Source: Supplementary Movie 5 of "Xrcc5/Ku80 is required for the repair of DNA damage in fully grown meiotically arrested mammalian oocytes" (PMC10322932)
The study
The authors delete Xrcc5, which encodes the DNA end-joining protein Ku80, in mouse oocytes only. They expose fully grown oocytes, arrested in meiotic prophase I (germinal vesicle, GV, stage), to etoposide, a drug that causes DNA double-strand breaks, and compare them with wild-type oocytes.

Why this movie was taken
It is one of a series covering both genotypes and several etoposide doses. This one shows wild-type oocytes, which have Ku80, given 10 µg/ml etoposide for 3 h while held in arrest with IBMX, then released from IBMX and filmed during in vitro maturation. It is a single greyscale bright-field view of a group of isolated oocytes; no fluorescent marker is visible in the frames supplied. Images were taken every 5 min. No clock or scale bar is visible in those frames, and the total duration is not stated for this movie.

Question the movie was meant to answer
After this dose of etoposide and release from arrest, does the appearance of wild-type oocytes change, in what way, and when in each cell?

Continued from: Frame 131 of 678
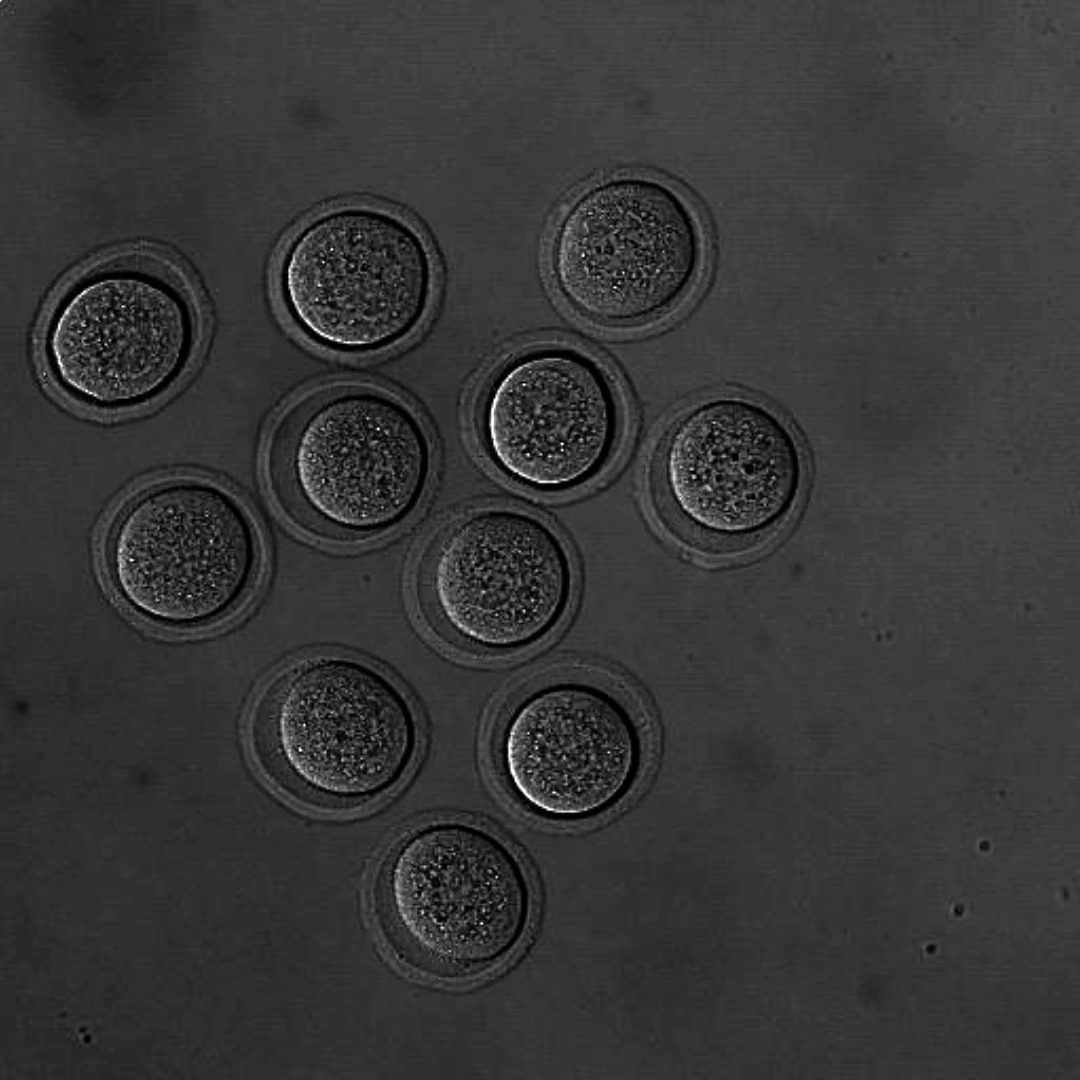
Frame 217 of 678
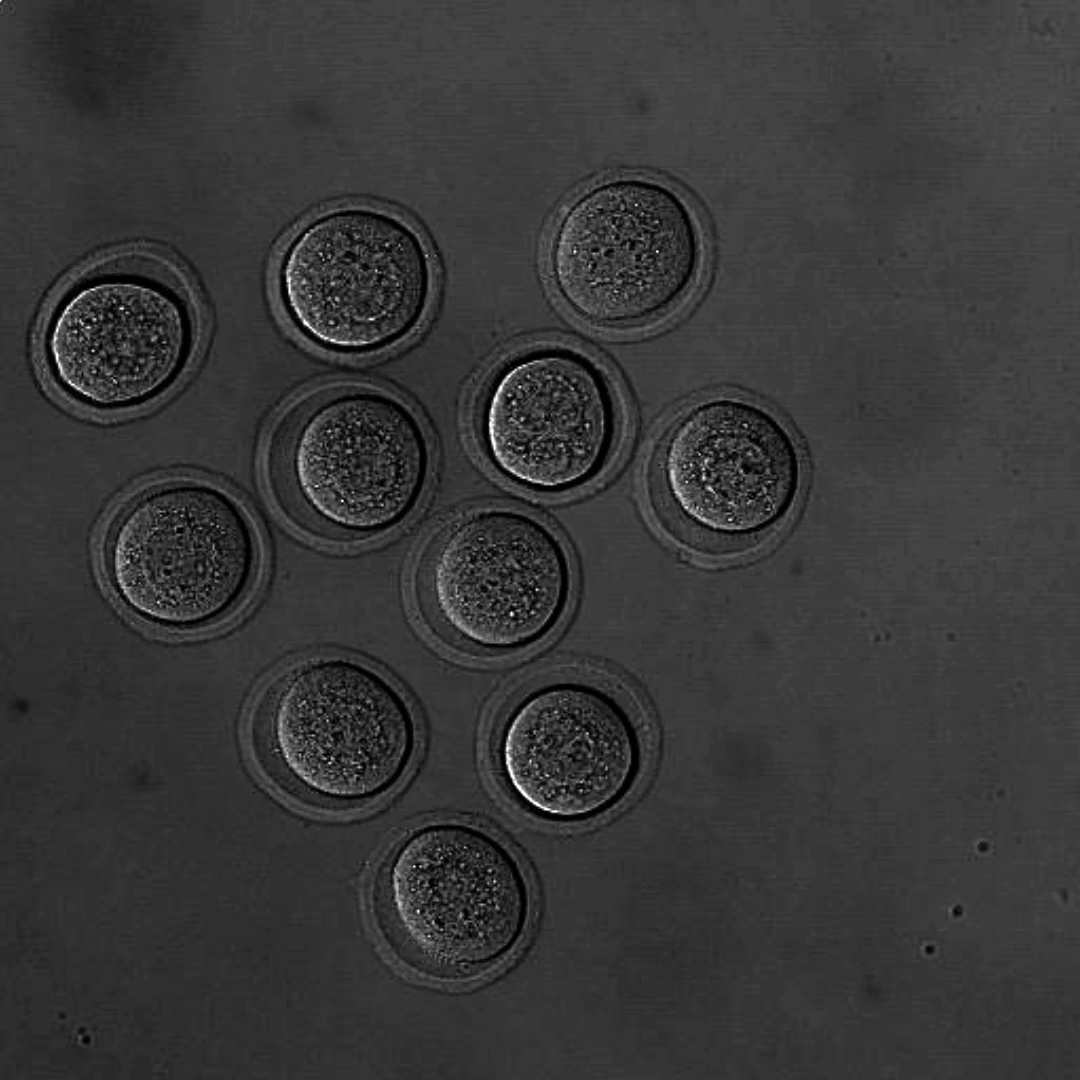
The cytoplasm is being reorganised in some cells, probably around a forming spindle. By about 255 minutes (4.25 hours) granules gather in arcs or rings around clearer inner zones in the rightmost oocyte, its upper-left neighbour and the uppermost left one, and more faintly in the oocyte at the left edge. In other work the meiosis I spindle is encircled by vesicles and then by mitochondria, which shape its movement to the cortex (PMC6959240). Similar rings appear in this study's untreated oocytes, so they look like part of normal maturation rather than a response to etoposide. The spindle itself is not resolved.

All eleven cells remain undivided, as they should. The earliest are under four hours past probable germinal vesicle breakdown and the last under three, well short of the usual time for a polar body. Nothing yet separates a damage-induced block from normal prometaphase I. Membranes stay intact, without fragmentation or collapse.

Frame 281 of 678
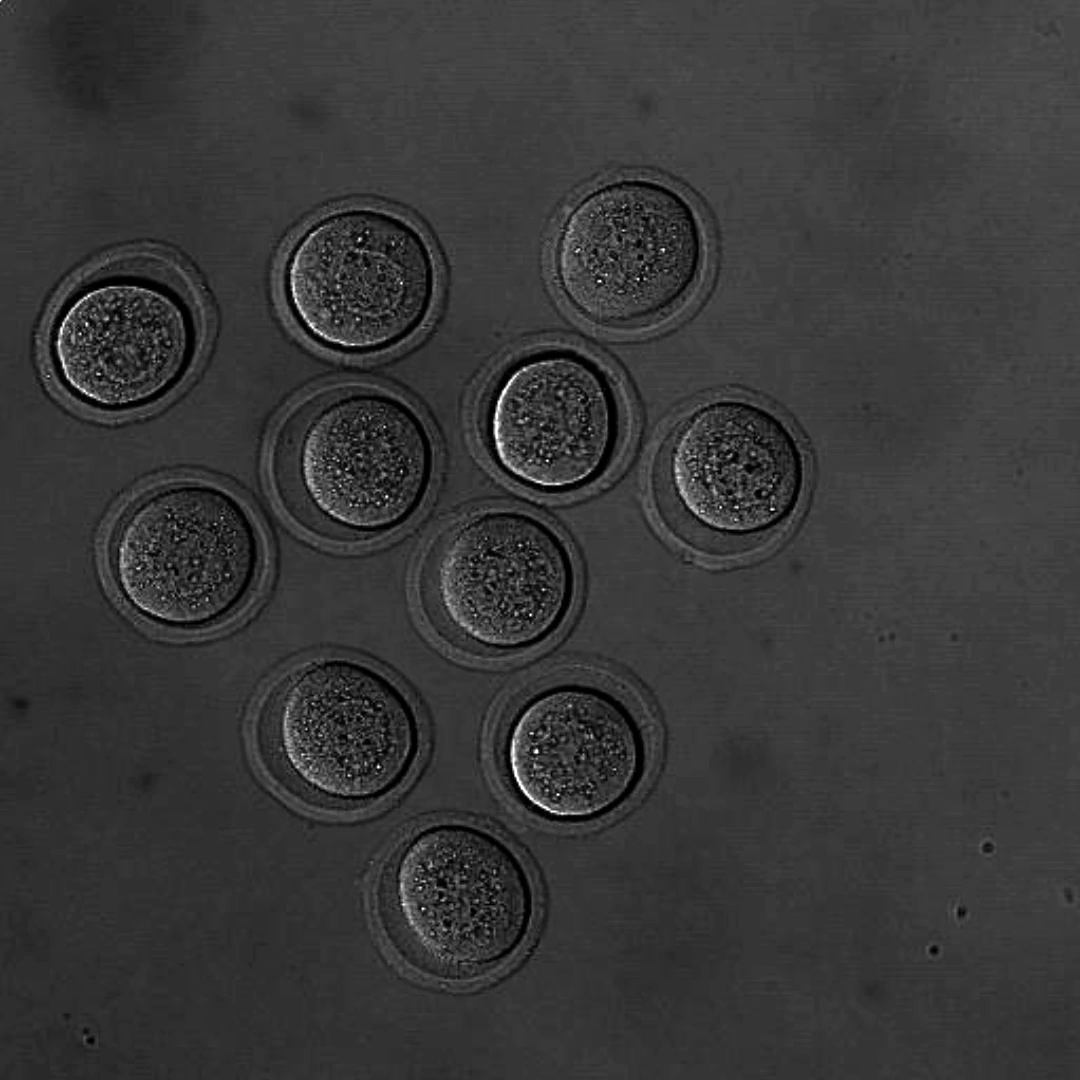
Meiosis I is proceeding without visible division: about 330 minutes (5.5 hours) into filming all eleven oocytes are undivided. The last is only about four hours past probable germinal vesicle breakdown and the first about five, so this is the expected stage for assembling a spindle and aligning bivalents, not evidence of a block.

The clearest sign of internal order is in the uppermost left oocyte, where a rounded zone becomes sharply outlined by a ring of fine material. Without a nucleolus, and with similar rings in untreated oocytes, this is more likely a spindle region bordered by membranes and mitochondria than a nucleus that has re-formed. In the upper-left neighbour of the rightmost oocyte the arcs loosen, but a granule-poor zone persists. Granules do not become coarser across the group. No cell fragments, shrinks or collapses.

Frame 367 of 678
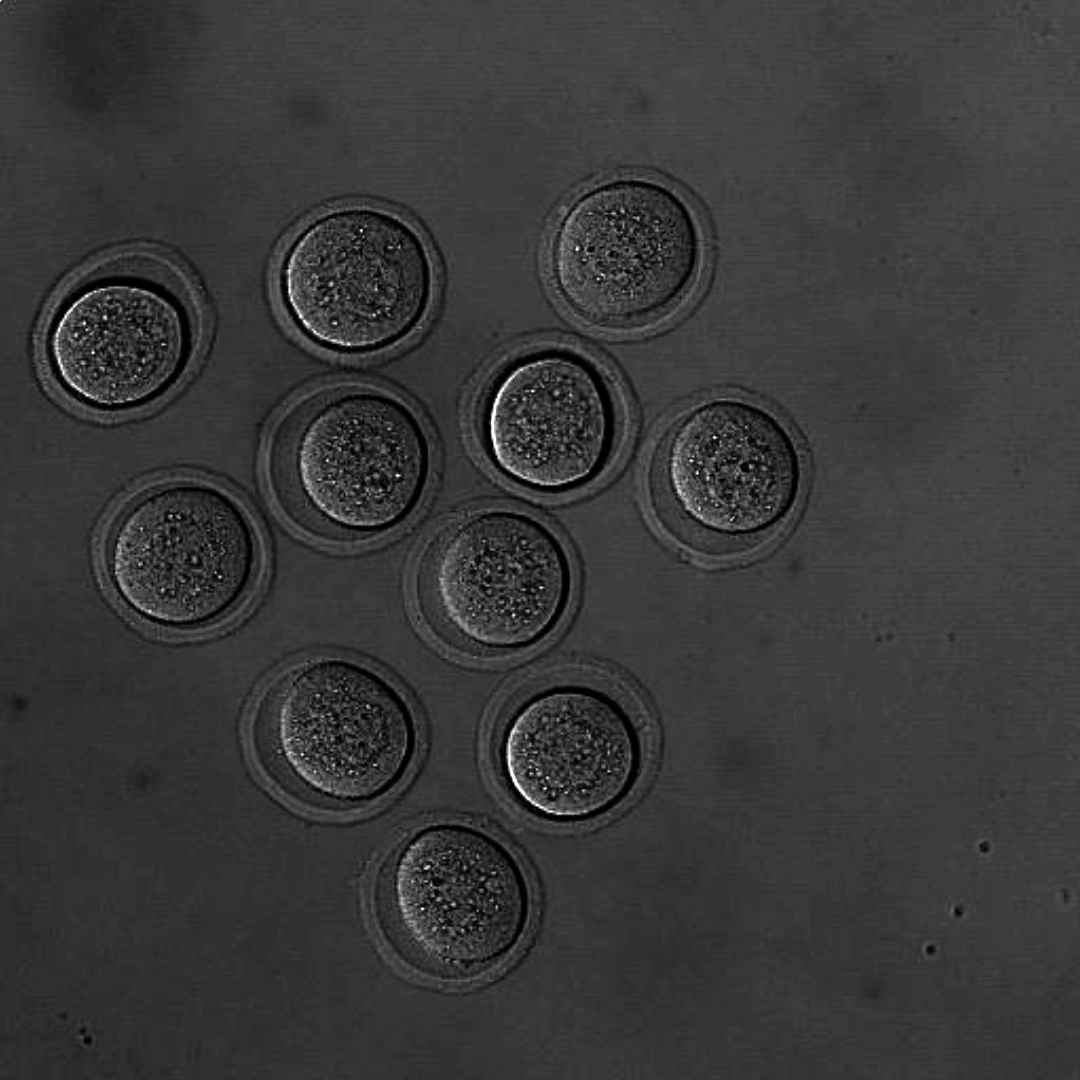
The oocytes are still within normal meiosis I about 430 minutes (a little over seven hours) into filming. None has divided, but the last is only some five and a half hours past probable germinal vesicle breakdown and the first under seven, so even undamaged cells would normally still be in metaphase I. APC/C should be restrained at this stage with or without DNA damage.

The granules keep changing arrangement. The ring outlining the rounded zone in the uppermost left oocyte is clear for much of the interval and breaks into partial arcs near the end, as might happen if a spindle inside it began to shift or tilted out of focus. No nucleolus appears within it, which further weakens the idea of a re-formed nucleus. Such rearrangement is probably driven by actin and microtubules. Outlines stay smooth and intact, with no fragmentation or collapse.

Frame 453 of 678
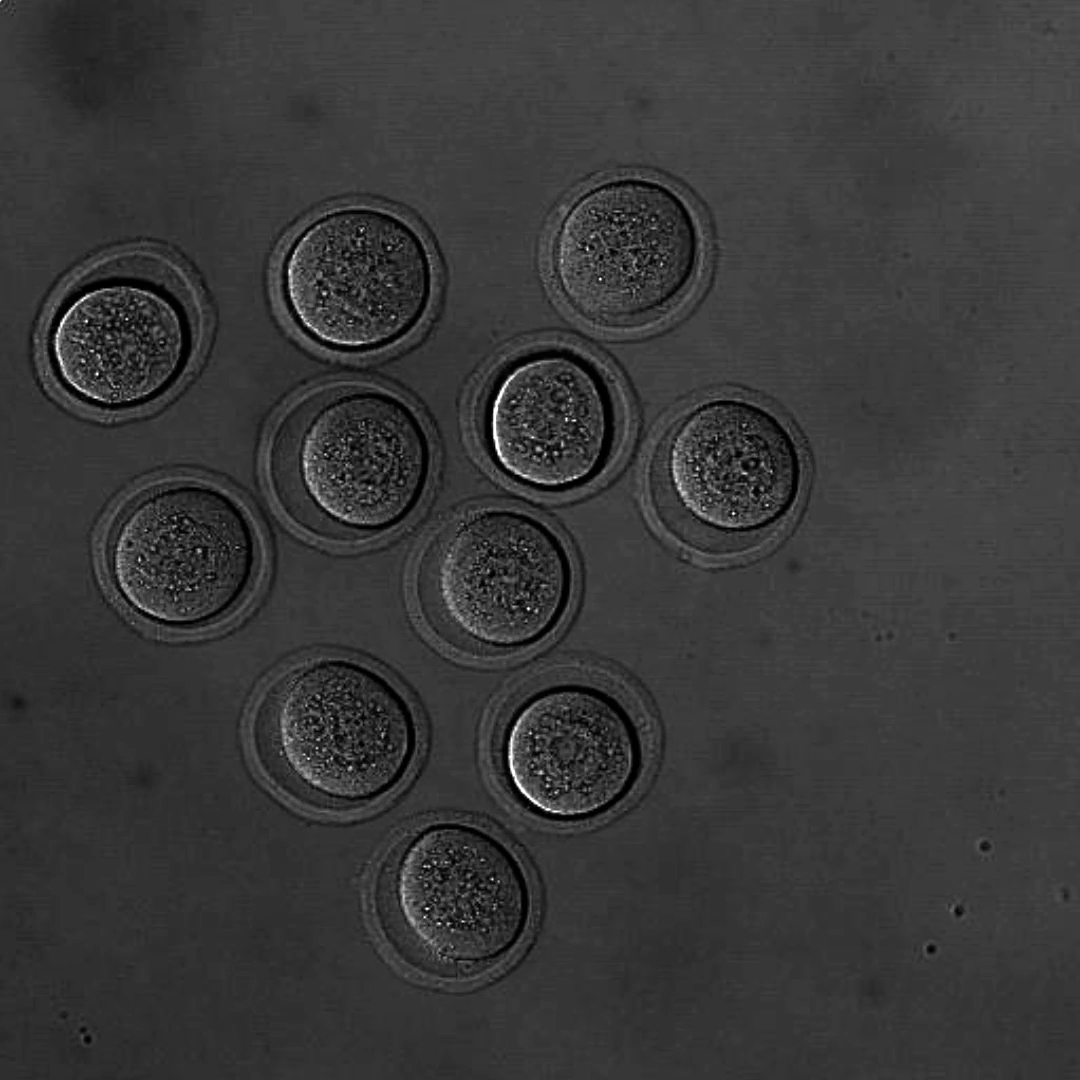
The oocytes are approaching the normal time for their first division, and none has yet divided. About 530 minutes (nearly nine hours) into filming, the earliest cells are a little over eight hours past probable germinal vesicle breakdown and the last about seven. Undamaged mouse oocytes usually extrude at about nine hours (PMC4667640), so the absence of polar bodies is not yet informative. A faint texture beneath the lowest oocyte is too small and ill-defined to call a polar body.

Organelles now look polarised in the upper-left neighbour of the rightmost oocyte: granules crowd toward one side, leaving the opposite side clearer. In the lower-right oocyte they form a loose ring around a clear centre. These patterns would fit an off-centre spindle in one cell and a central or end-on one in the other, although neither spindle is resolved. Outlines stay smooth and volumes steady.

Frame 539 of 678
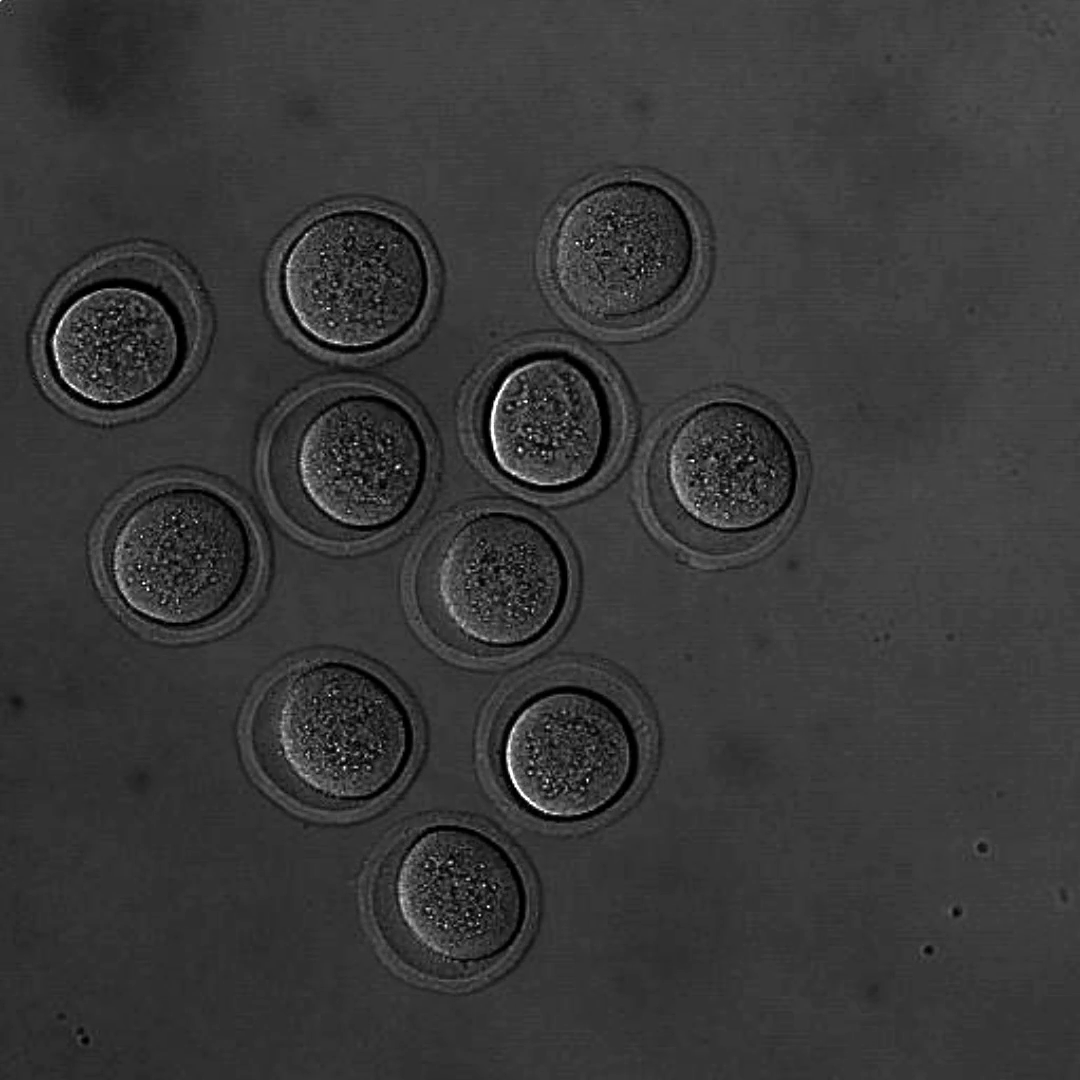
The treated oocytes are beginning to fall behind. About 630 minutes (10.5 hours) into filming all eleven are undivided, roughly nine to ten hours past probable germinal vesicle breakdown, whereas by this time at least three of twelve untreated wild-type oocytes in this study have extruded a polar body. This is the first point at which the lack of division could mean something. Persistent spindle-checkpoint signalling from damaged chromosomes, as reported elsewhere after etoposide (PMC4667640), would fit, but ordinary lateness cannot yet be excluded.

In the upper-left neighbour of the rightmost oocyte the granule-poor zone becomes cup-shaped, edged by bright streaks and open toward the cortex. A spindle that has migrated to the surface would probably look like this, which suggests that spindle assembly and movement occurred and that anaphase is what is missing. The faint texture beneath the lowest oocyte is no longer distinct, arguing against a polar body. No cell shrinks, fragments or ruptures.

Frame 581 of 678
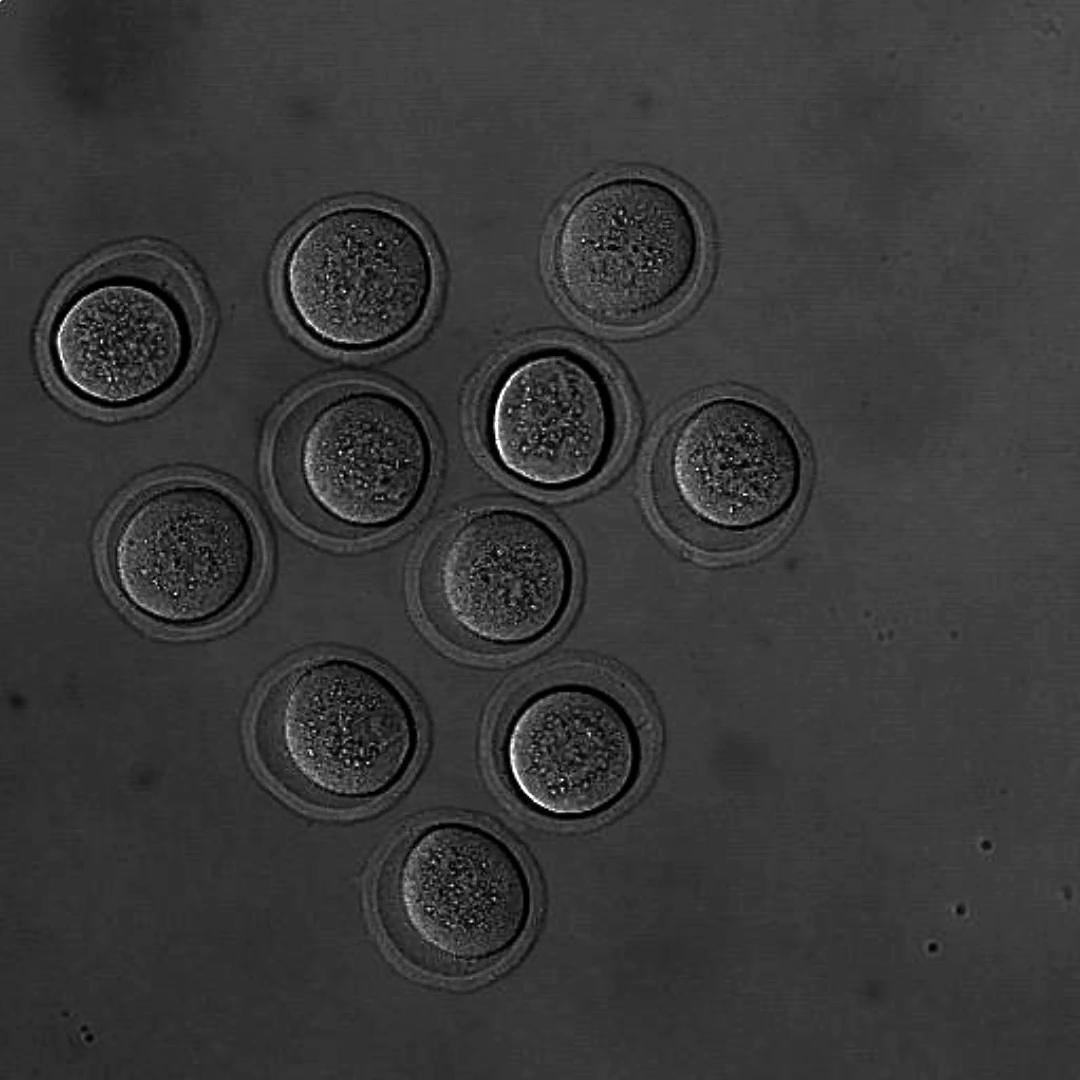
A hold before anaphase I is becoming likely. About 680 minutes (a little over 11 hours) into filming none of the eleven oocytes has divided, while about seven of twelve untreated wild-type oocytes have extruded a polar body by now. The treated cells are about 10 to 11 hours past probable germinal vesicle breakdown, at the end of the usual window (PMC4659839).

Spindles may nevertheless be in place. At the end of the interval the lower-left oocyte shows a granule-free zone against its cortex, with a straight streak running inward from the surface. Similar lines appear in untreated oocytes shortly before extrusion, so this is probably the edge of a cortical spindle. The upper-left neighbour of the rightmost oocyte keeps its own clear zone facing the cortex. Spindles that reach the surface without anaphase would fit checkpoint restraint of APC/C better than failed assembly, at least in these two cells. Membranes stay smooth and cell sizes steady.

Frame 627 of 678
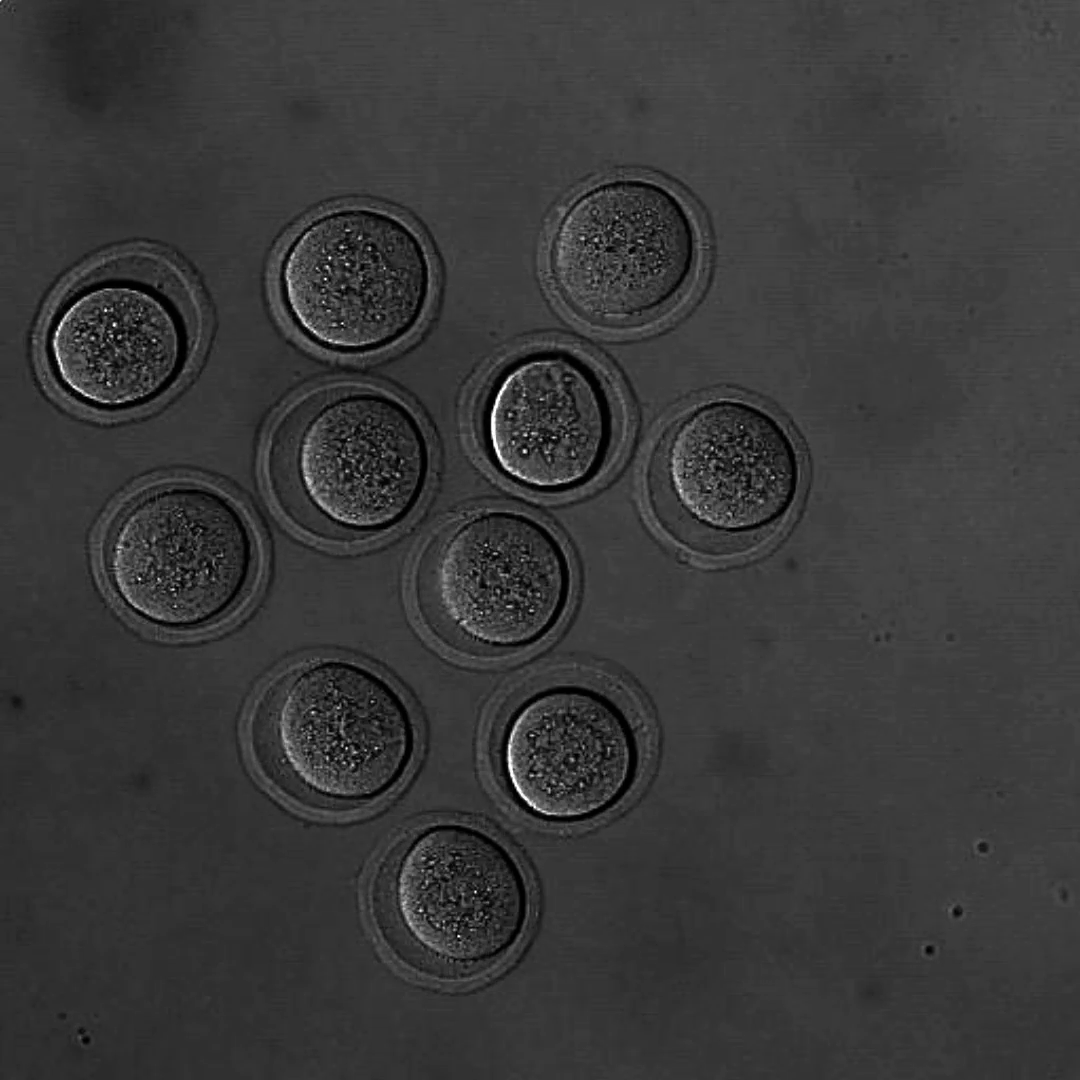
The delay before anaphase I persists. About 735 minutes (just over 12 hours) into filming none of the eleven has divided, roughly 10.5 to 12 hours past probable germinal vesicle breakdown, while about eight of twelve untreated wild-type oocytes have now done so. Restrained APC/C is the likely cause, as other work found after DNA damage in mouse oocytes (PMC4659839), but nothing here reports APC/C or the checkpoint.

The lower-left oocyte keeps its cortical granule-free zone, and its straight streak comes and goes with focus, so the probable spindle has not entered anaphase over these 55 minutes. The neighbour of the rightmost oocyte likewise keeps its clear zone. Across the group, granules have drawn inward from the periphery compared with the first hours, leaving a smoother rim, and they have not become coarser. Mitochondria and vesicles gathering toward the cell interior could produce this. All cells keep intact membranes and steady volumes, with no sign of degeneration.

